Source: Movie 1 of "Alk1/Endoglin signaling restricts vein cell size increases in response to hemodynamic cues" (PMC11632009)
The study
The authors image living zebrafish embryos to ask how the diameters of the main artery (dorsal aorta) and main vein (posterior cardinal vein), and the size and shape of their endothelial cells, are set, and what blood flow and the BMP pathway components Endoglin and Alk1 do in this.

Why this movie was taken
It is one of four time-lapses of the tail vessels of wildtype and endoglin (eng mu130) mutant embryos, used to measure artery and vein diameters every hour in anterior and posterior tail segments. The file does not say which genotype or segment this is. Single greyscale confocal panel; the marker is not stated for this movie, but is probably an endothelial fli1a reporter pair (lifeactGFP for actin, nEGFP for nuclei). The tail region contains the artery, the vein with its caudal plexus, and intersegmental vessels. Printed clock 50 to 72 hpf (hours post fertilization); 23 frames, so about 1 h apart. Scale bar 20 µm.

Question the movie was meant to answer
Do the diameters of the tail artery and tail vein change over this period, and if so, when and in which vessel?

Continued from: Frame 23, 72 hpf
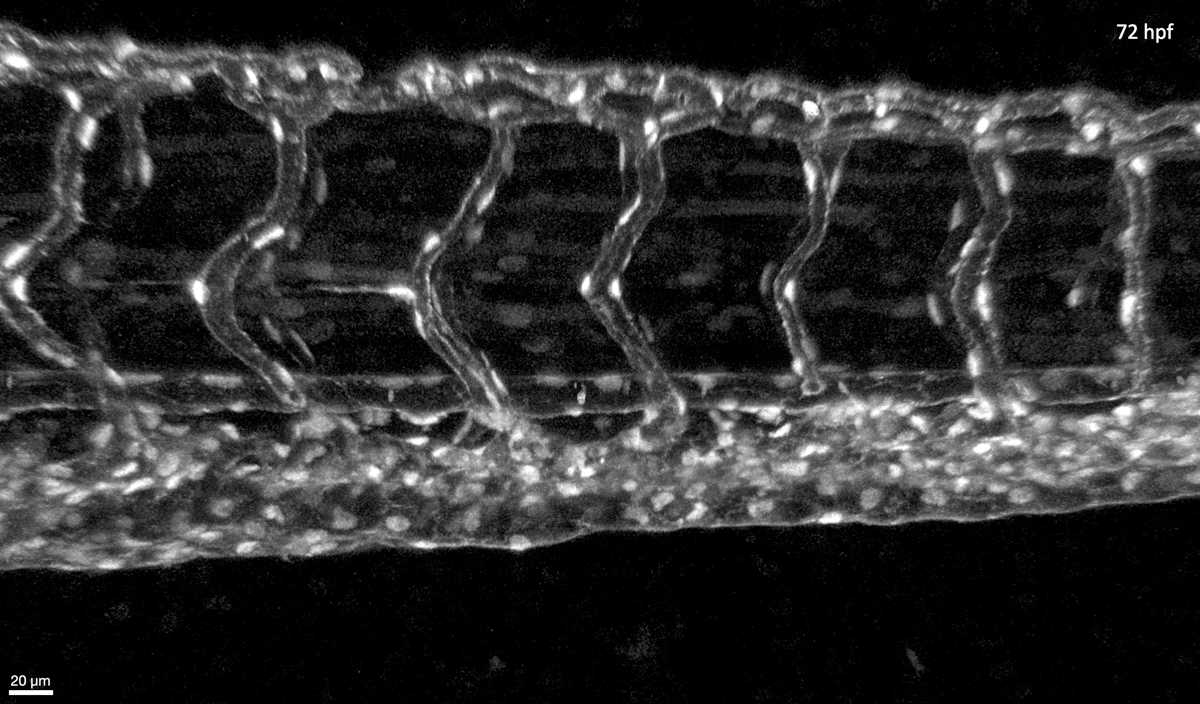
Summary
The dorsal aorta carries blood tailward; the caudal vein and its plexus return it, and intersegmental vessels link the trunk to the dorsal vessel. Because endothelium forms these walls, cell number, shape and arrangement set vessel calibre, with blood pressure contributing.

From 50 to 61 hpf, the aorta stays about 20-22 µm across while the venous bed remodels. Avascular gaps between its channels lose about three quarters of their area by 56 hpf, and the last clear one closes by 68 hpf. Channels are probably joining or pressing together. The bed becomes shallower, first at its anterior end from about 55 hpf, then along the whole segment after about 62 hpf. The aorta narrows steadily from about 61 hpf to roughly 15 µm at 72 hpf, mainly because its floor rises toward the roof, and dark spaces grow between that floor and the vein.

Intersegmental vessels spread apart until about 68 hpf, indicating elongation. Transient small bodies in the aorta, probably blood cells, suggest continued perfusion. Cell elongation, rearrangement or shrinkage could explain the narrowing, but cell outlines are not resolved.

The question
Yes: both vessels become smaller, the vein first. Venous bed depth below the aortic floor falls from about 99 to 72 µm anteriorly, mostly before 62 hpf, and from about 70 to 57 µm in mid-segment, mostly after it; excluding the dark spaces, the late venous depth is smaller still. The aorta measures about 20-22 µm up to 61 hpf, 19-20 at 62, 18 at 65, 16-17 at 68 and 15 at 72 hpf, a loss of about 25-30%.

The direction and timing are clear in this embryo, but early venous depth includes separate channels and tissue gaps, so it is not one lumen's diameter. Genotype is not stated. Elsewhere the wildtype aorta narrows between 48 and 72 hpf, with cells elongating along the flow, whereas without Endoglin it widens (PMC11392406). Among the study's three companion movies, one aorta narrows from a similar time and two widen, so this embryo is probably wildtype. One embryo cannot establish the rule.

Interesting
1. The segment lengthens by about 13%, judged from intersegmental spacing, then stops at about 68 hpf. Endothelial cells might redistribute from circumference to length, but the timing fits simple stretching poorly: the aorta holds its calibre through the first half of the elongation and keeps narrowing after it ends. Active cell shape change is therefore more likely, though unproven. Tracking nuclei and mosaic-labelled cell outlines would test it.

2. A process at one intersegmental bend, a short stub at 50 hpf, grows headward along the horizontal myoseptum, reaching about 50 µm by 65 hpf, then stalls; a fainter strand lies farther headward. These could be lymphatic precursors or endothelial sprouts. Growth is clear, identity uncertain. Prox1 or lyve1b reporters and Vegfc-Flt4 inhibition would distinguish them.

3. Dark spaces beneath the aorta start as small pockets at about 53-58 hpf and enlarge, especially after 64 hpf, as the aortic floor rises. They could be tissue space left as the artery narrows away from the vein, or an unlabelled venous lumen. Their growth is clear, their nature unknown. Dye angiography with optical cross-sections would show whether they carry blood.

